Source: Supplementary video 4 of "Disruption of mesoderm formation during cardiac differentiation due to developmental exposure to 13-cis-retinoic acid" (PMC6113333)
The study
The authors expose human pluripotent stem cells (H1 embryonic stem cells and C15 induced pluripotent stem cells) to the acne drug isotretinoin (INN, 13-cis-retinoic acid), before or during differentiation towards heart muscle cells in a monolayer culture, and test what the drug does to the cells.

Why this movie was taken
It belongs to the pre-exposure test. Undifferentiated H1 cells were treated with 25 nM INN, the drug was removed when differentiation began, and the culture was then taken through the cardiomyocyte protocol. Video 2 is the H1 culture without pre-treatment; Video 3 is the pre-treated C15 culture. This is a single greyscale view that looks like transmitted light, with no fluorescent marker described. The black side bars, round white button and corner arrows appear to be a camera or screen interface, not part of the sample. The paper does not name the pale rounded areas or the darker material between them. Day of filming, frame interval and scale are not given; no clock or scale bar is visible.

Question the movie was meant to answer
What do cultures from INN pre-treated H1 cells look like after the cardiomyocyte protocol, and does anything in them move, where and how?

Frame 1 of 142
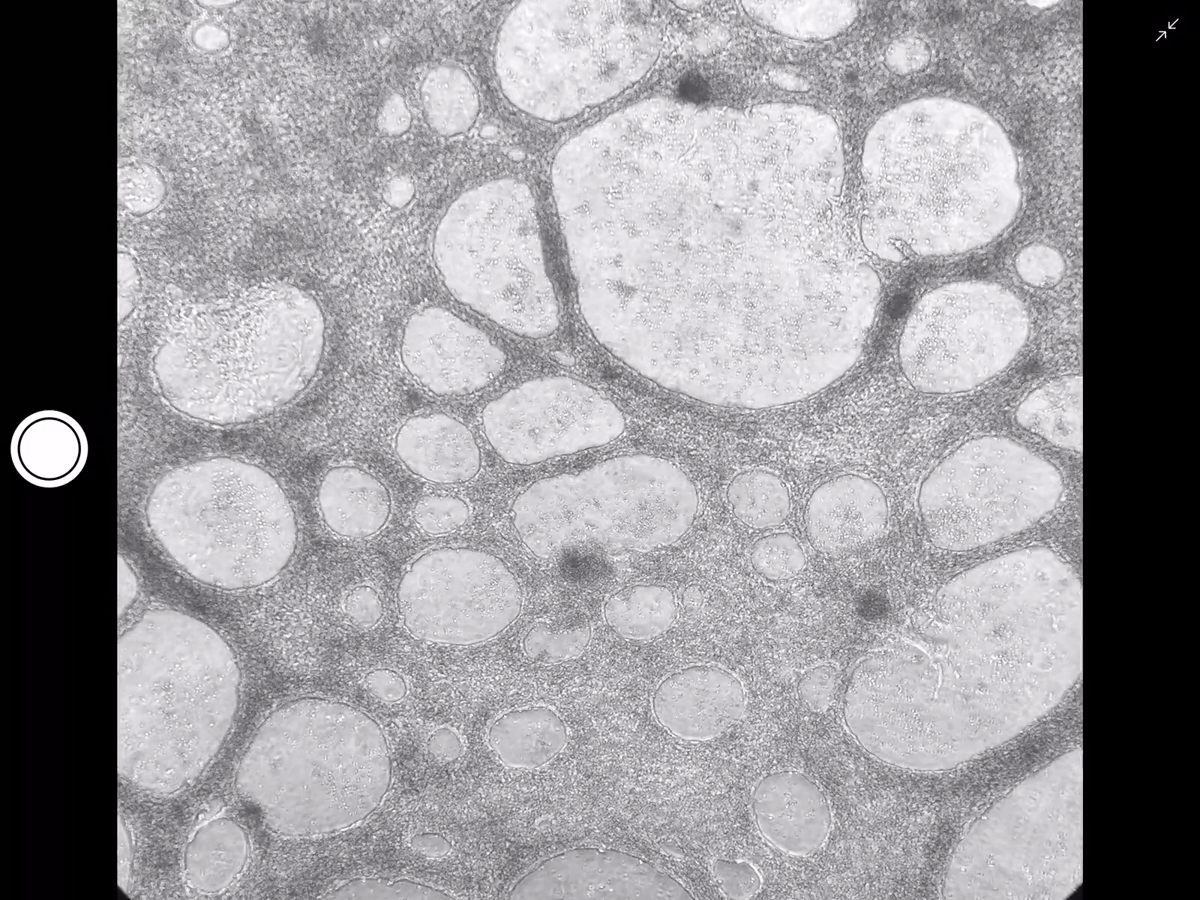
This culture descends from human embryonic stem cells that were exposed to isotretinoin while still pluripotent, then taken through a monolayer cardiomyocyte protocol without the drug. Such protocols generally steer cells through mesoderm to cardiac progenitors and then cardiomyocytes, usually alongside non-muscle cells. Working cardiomyocytes fire spontaneously: calcium entry triggers release from the sarcoplasmic reticulum, sarcomeres shorten, and gap junctions pass excitation on so that neighbours beat together. Isotretinoin can isomerise to all-trans retinoic acid, which acts through nuclear receptors and can push stem cells out of pluripotency, so prior exposure might alter their competence to make heart muscle. Motion tests that function.

The cells now form a continuous, granular network, probably a dense sheet, around many rounded pale areas. These are probably openings where the sheet has retracted or detached; thin, flat cells or fluid-filled blisters are alternatives. Their smooth, arched margins, and the narrow dark strands between large neighbours, suggest tissue under tension, which non-muscle actomyosin could produce as readily as cardiac muscle. Darker strands and a few compact dark spots probably mark thicker or piled-up cells. Transmitted-light contrast cannot identify cardiomyocytes, and one still frame cannot show whether any part beats.

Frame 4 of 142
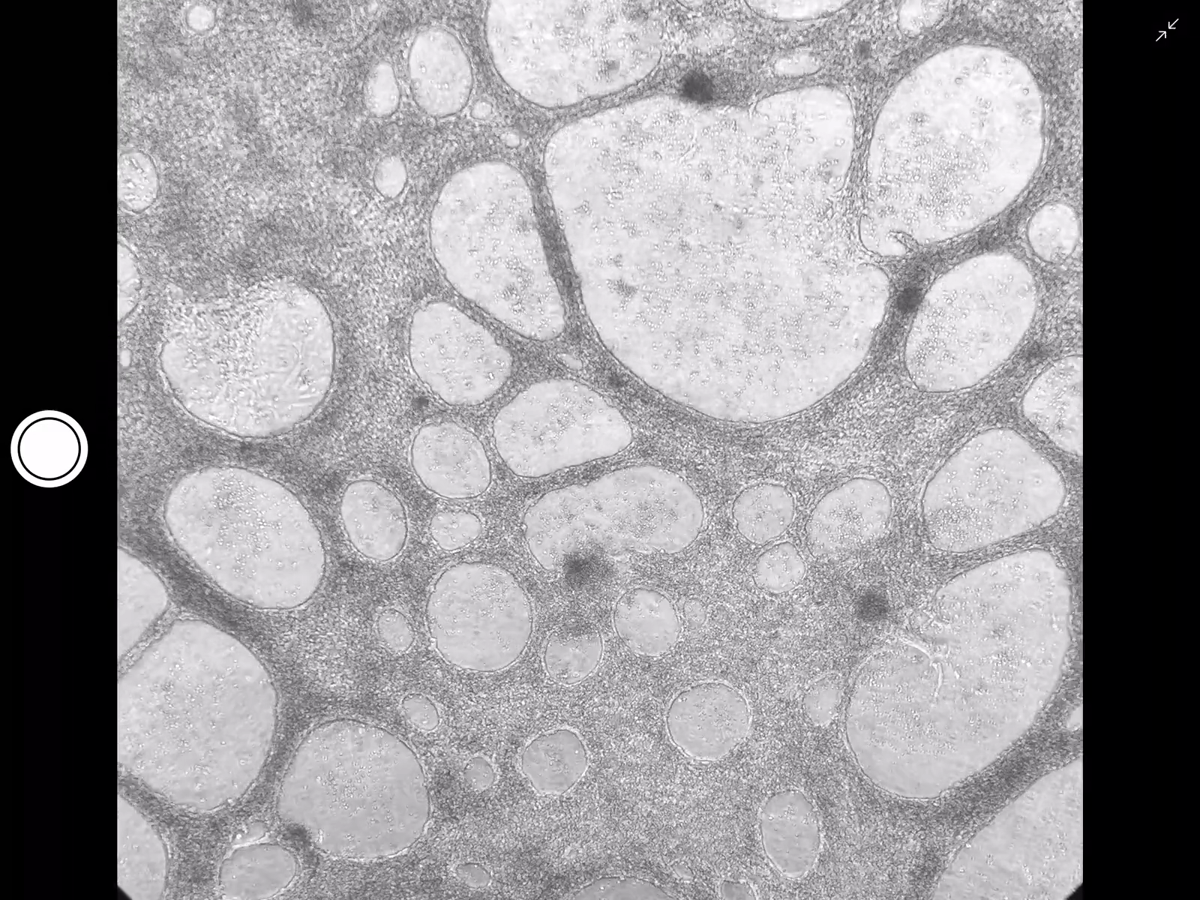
The tissue network is pulling on itself from several sides, most likely through a coordinated contraction. The lower left slides inward and down, the lower edge drops, and both the upper left and the far upper right are drawn upward, so the sheet is stretched from top to bottom. Near the lower edge the tissue itself has lost about 9% of its area, a local shortening, while upper-left tissue has expanded by a similar amount. The large upper-right opening lengthens into an oval, and a central opening narrows sideways and grows taller. Because regions move in different directions while two compact dark spots near the lower middle barely shift, this is deformation rather than stage drift; those spots may be anchor points.

Specks inside several openings stay still as the rims pass over them, which favours gaps above a fixed floor over fluid-filled blisters. A loosely anchored sheet would let local shortening travel far, stretching compliant strands elsewhere, so a moving region need not itself be contracting.

Cardiomyocytes linked by gap junctions could produce this by shortening together, but without a known frame interval slow non-muscle contraction remains possible. Relaxation and repetition would indicate beating; neither has appeared yet.

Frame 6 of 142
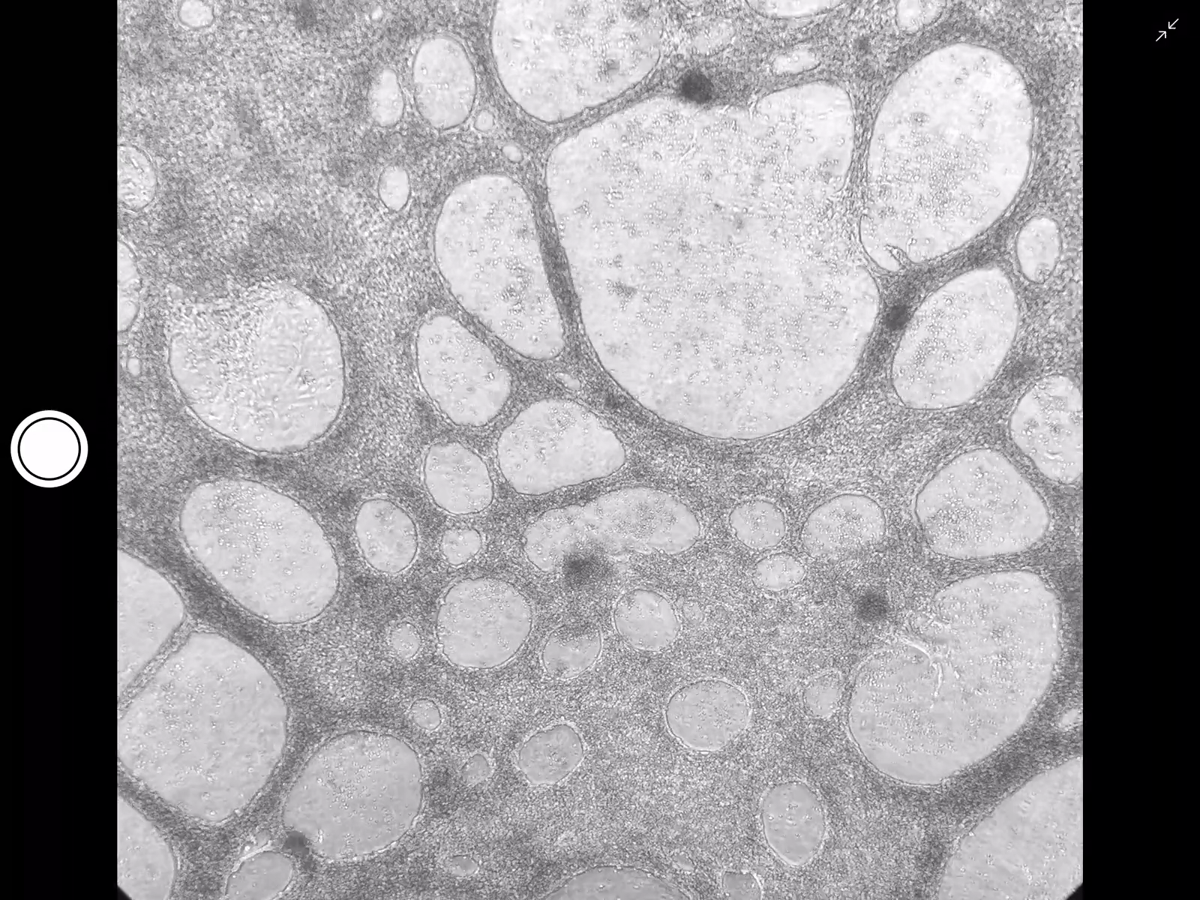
The tissue is now contracting toward its lower middle, the region around the two compact dark spots. Material converges from two sides: the left side moves right and down, and the right side moves left and down. Several openings in this region shrink or flatten, including the round one beside the left spot and the bean-shaped one above it, and the tissue just below and beside the left spot has lost about 11% of its area since frame 1. The sheet there is therefore probably shortening itself rather than being towed. Meanwhile the large central opening stretches downward, as expected of a passive gap near its edge.

The lower edge, which had been pulled down, now creeps back up as its tissue begins to lengthen again. The far right had been drawn upward and also reverses. These are the first signs that pulling can switch off or be overpowered. The left moves more in the first step and the right more in the second. This could reflect excitation spreading through gap junctions or just mechanical lag. The dark spots, including one at the top, barely move, which fits anchorage. Rapidly coordinated shortening fits cardiomyocytes, but a full relaxation and repeat are still missing.

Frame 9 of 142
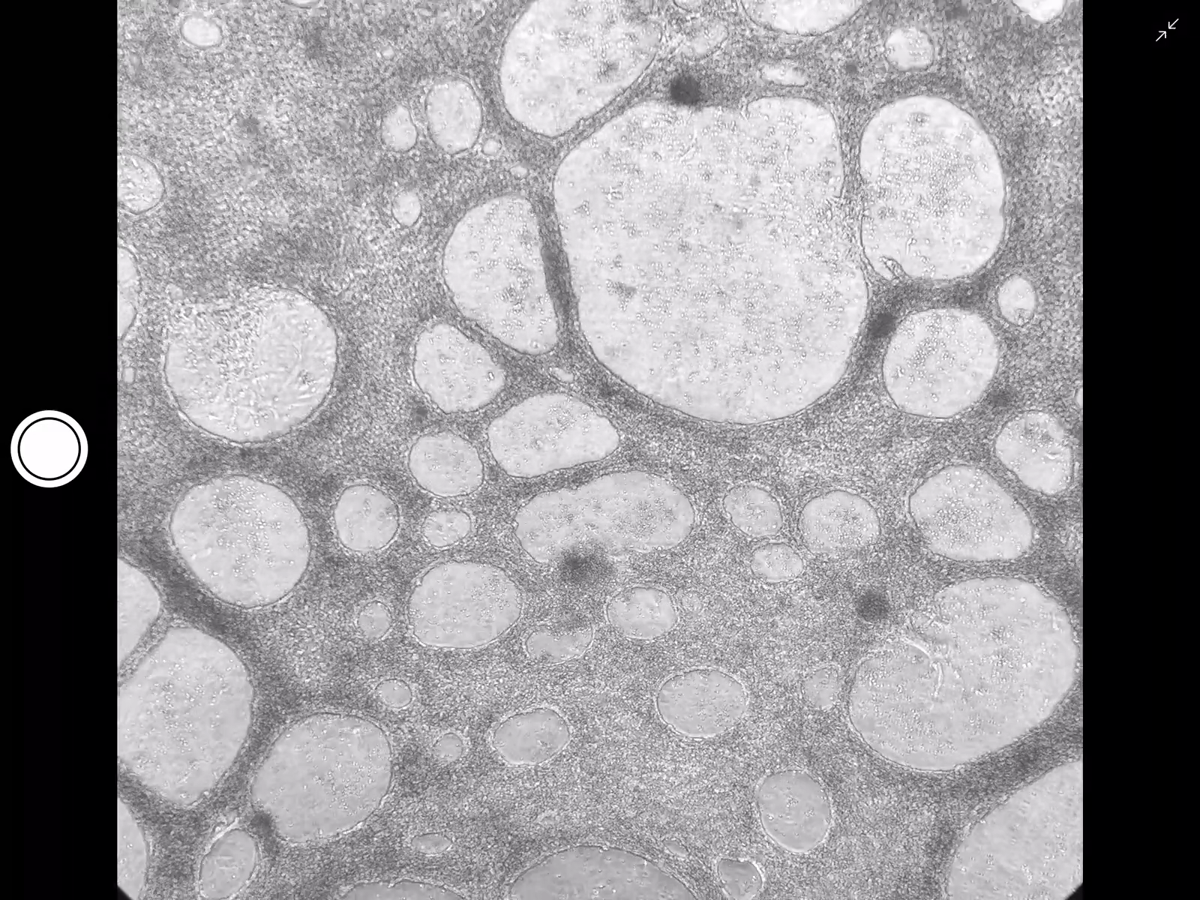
The contraction is letting go on the lower left, giving the first relaxation seen at a site that had just shortened. The tissue there reverses from inward and downward to leftward and upward, and a slanted oval opening becomes rounder. Near the left dark spot, the round opening that had shrunk widens again, as expected if the sheet around it is lengthening. In working cardiomyocytes, calcium reuptake frees the crossbridges and stretched neighbours pull the tissue back.

The upper right still travels down and inward, and its elongated opening shortens. This could be continued contraction or recoil from its earlier upward stretch. The two sides are therefore out of phase, through either delayed excitation or mechanical lag. The lower edge keeps rising and small openings there flatten, but the sheet around them has regained the area it had lost, so this is recovery. The strip below the large central opening is still about 6% short of its starting area, so release is incomplete.

The two lower-middle spots hold still, but a dark spot at a strand junction on the right moves with the tissue, and the one at the top now slides sideways a little, so not every dark clump is an anchor. Reversal favours beating over slow non-muscle retraction; a repeat is still needed.

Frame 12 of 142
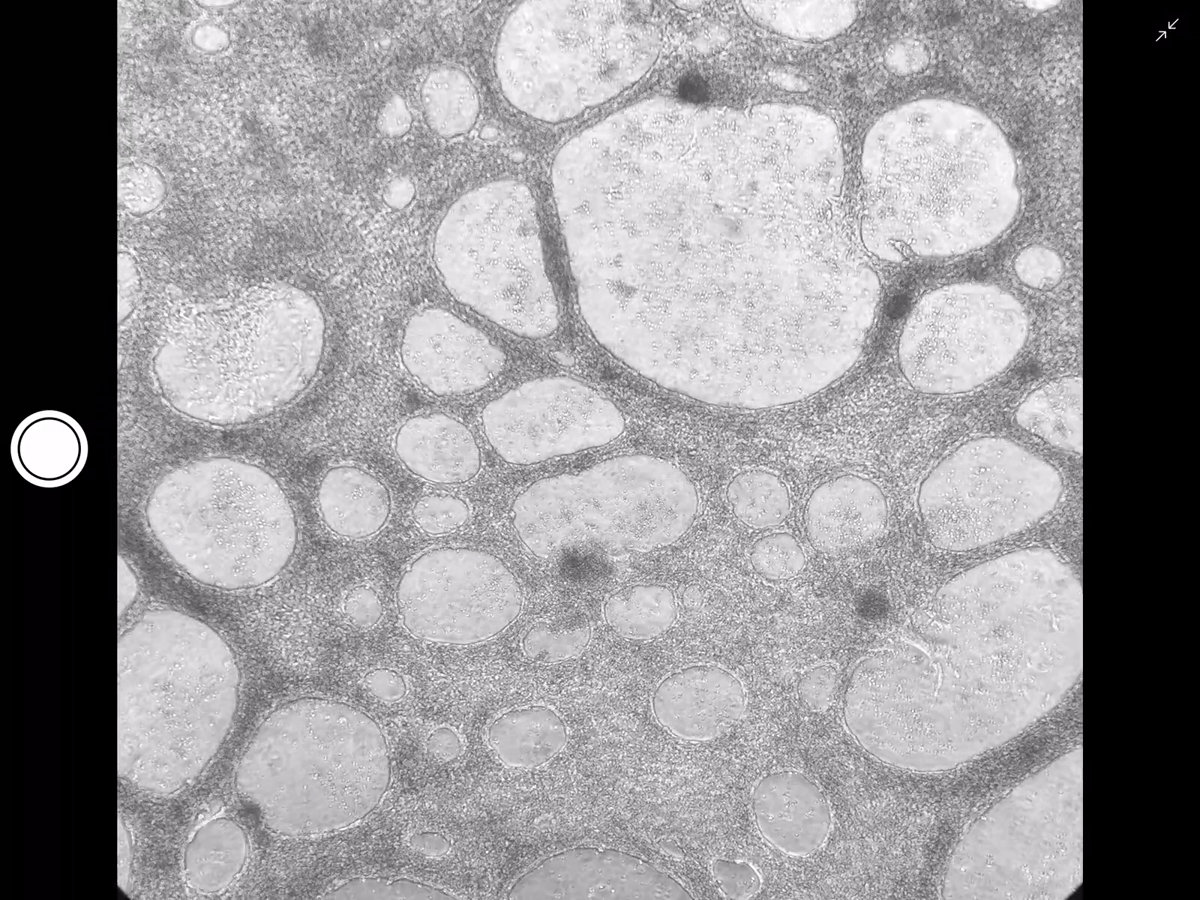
The lower-middle tissue is now relaxing on both flanks. The left keeps moving up and outward, while the right, still travelling inward at the last note, reverses and moves up and outward too. The opening above and left of the left dark spot's lower neighbours widens, the bean-shaped opening deepens, and the large lower-right opening stretches away from the right spot, which stays fixed. Along the lower edge, the rise has largely stopped.

The return is probably more than elastic recoil. In the upper right, the opening's roof first sinks while its floor rises, leaving it shorter and broader before the roof partly recovers. In the upper left, tissue from the corner and from below draws together and small openings shrink slightly. Dense outer tissue may therefore be shortening as the lower middle lengthens, as separately timed cardiomyocyte territories could do.

The right side has now gone up, down and up again. That amounts to about one complete excursion, so a second, matching one is still needed before this can be called a rhythm.

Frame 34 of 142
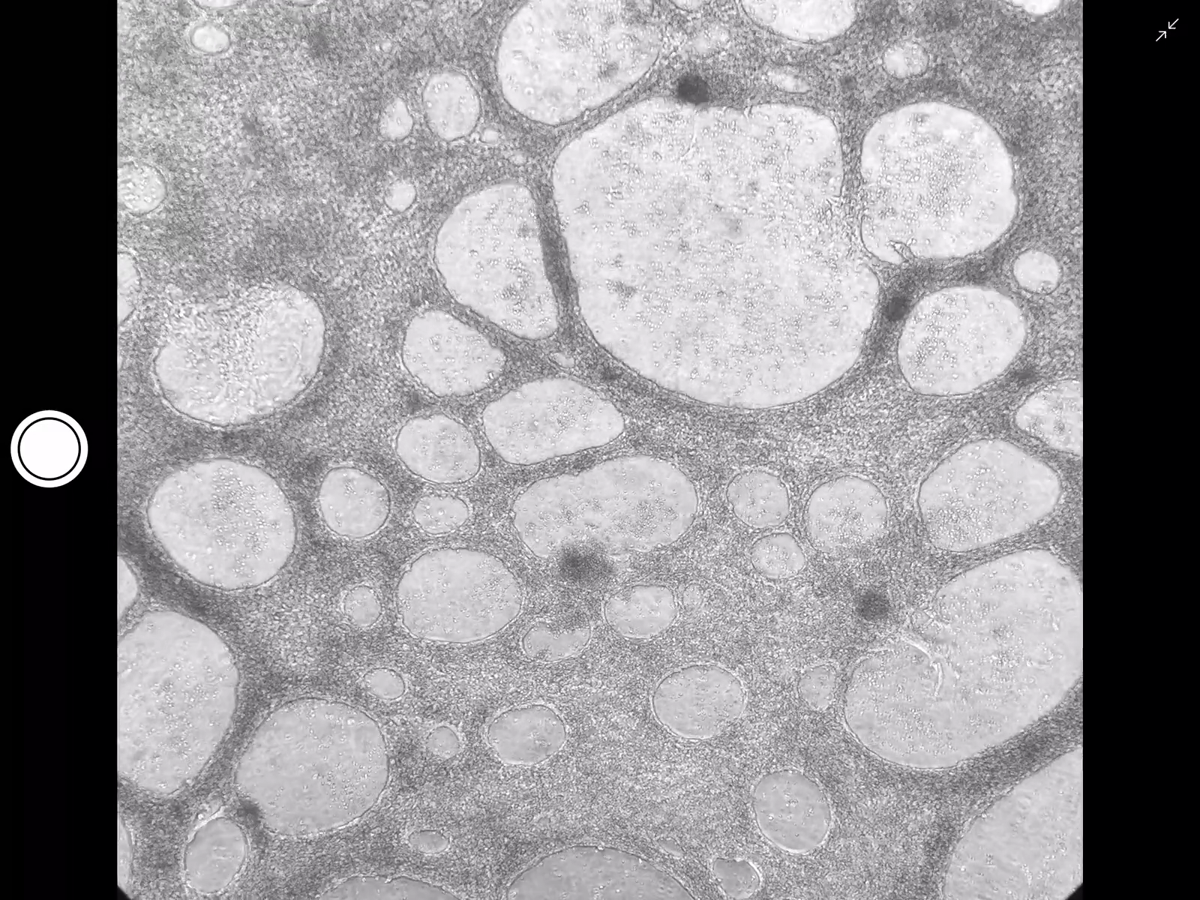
The tissue is beating. It has repeated the whole contraction-relaxation sequence twice since the last note and come back to almost the same shape, with the same openings, strands and fixed dark spots. This is the matching cycle that was missing, and it makes slow non-muscle retraction a poor explanation. Coupled cardiomyocytes are now the likely motor.

The order was also repeated: the lower left was drawn inward, carrying a thin strand in from the left margin, as the upper-right opening stretched upward. The lower middle then converged, flattening openings beside the left spot, before both sides recoiled. The left flank takes five to six frames to be drawn in and about as long to return, so relaxation is not clearly slower than contraction here. A preserved sequence suggests a stable pacemaker and conduction route, though mechanical lag contributes.

The shared shape is a moment in the cycle rather than a pause: the left flank is fully out again at frame 34, but the right flank is still rising. No strand has visibly torn, so the deformation is elastic.

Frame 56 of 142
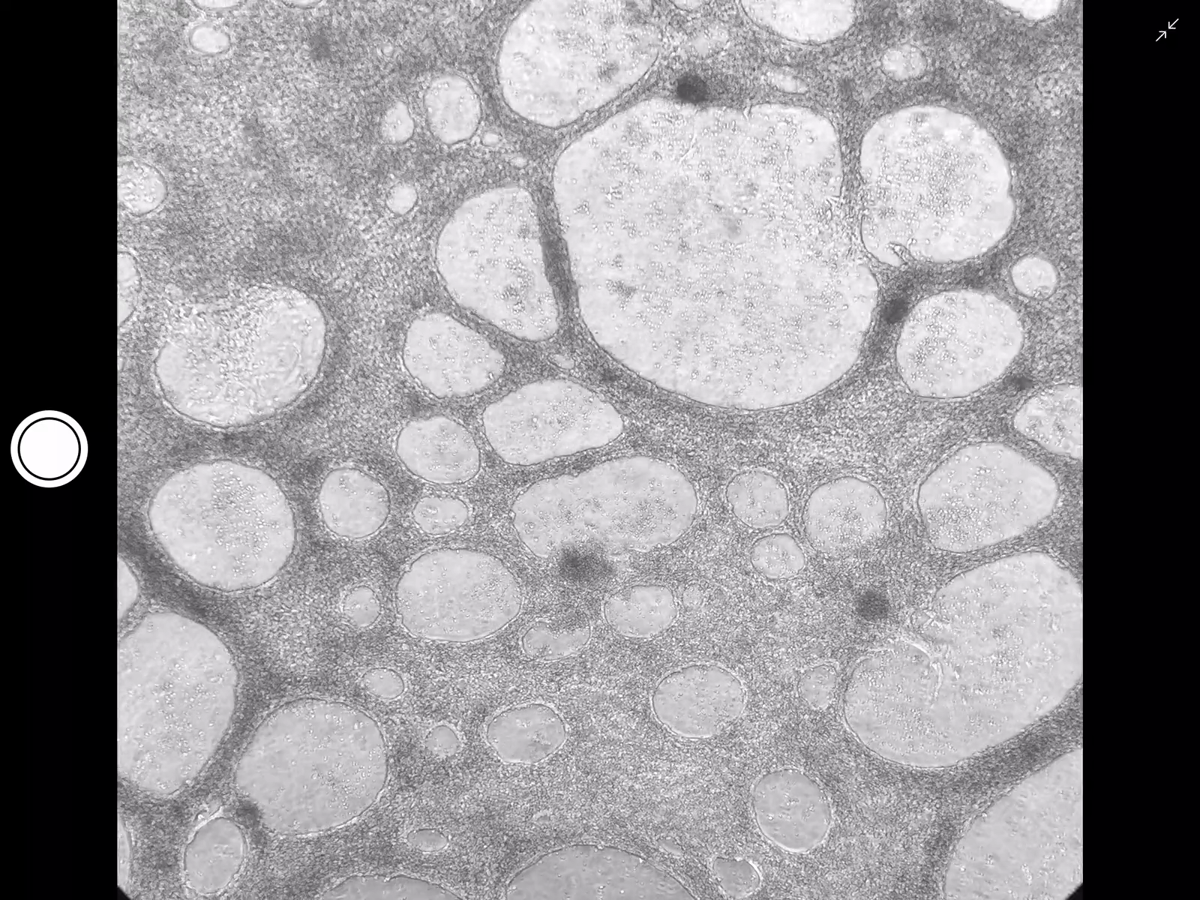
The tissue is still beating in the same order, and its architecture holds. The openings, strands and fixed dark spots keep their arrangement with no visible tear. Frames 34, 45 and 56 catch nearly the same moment of three successive beats, with the left flank fully out and the right still rising, which fits regular pacing, although the rate in seconds remains unknown.

The right side passes through two phases. The roof of the upper opening is first drawn upward over about five frames. Tissue then enters from the right margin, and the neighbouring openings narrow sideways before rounding up again. The opening below it also loses about a quarter of its area between its widest and smallest states. If the sheet were merely towed toward the middle, it should widen in that direction, so cardiomyocytes there are probably shortening too, although recoil from the vertical stretch could contribute. The slow return I attributed to relaxation therefore may include a later inward contraction.

Isotretinoin pre-exposure evidently did not abolish beating here, but this view cannot measure cardiomyocyte yield or compare it with untreated cultures.

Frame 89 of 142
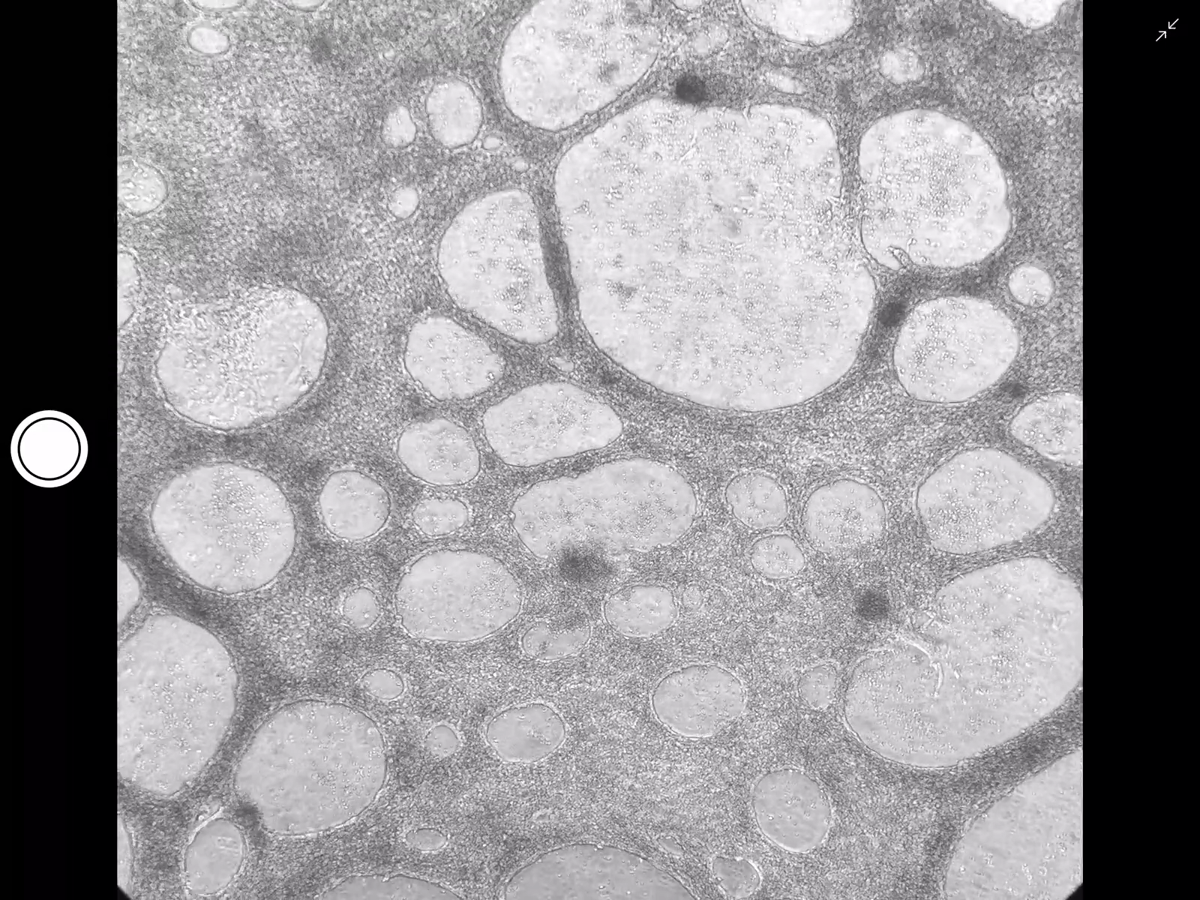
The tissue keeps beating to the same rhythm without visible remodelling. Frames 34, 45, 56, 78 and 89 all catch a similar moment of a cycle slightly longer than 11 frames, so a stable pacemaker probably still leads it. Openings, strands and fixed dark spots match frame 56. The slightly lowered upper right fits frame 89 falling a little earlier in its beat, before the right flank has finished rising.

The latest beat strengthens the case for local shortening. Beside the left dark spot, a wide oval opening first narrows sideways and grows taller, as it would if merely deformed by its neighbours. By frame 85 its extra height is gone while it is still about a fifth narrower, so it has lost about a quarter of its area. This suggests that the cardiomyocytes around it are now shortening, mainly in one direction. Meanwhile openings farther left stretch diagonally, then round up, while tissue enters from the right margin.

The lower left travels inward until about frame 83-84 and has nearly recovered by 88, about as quickly as it was drawn in.

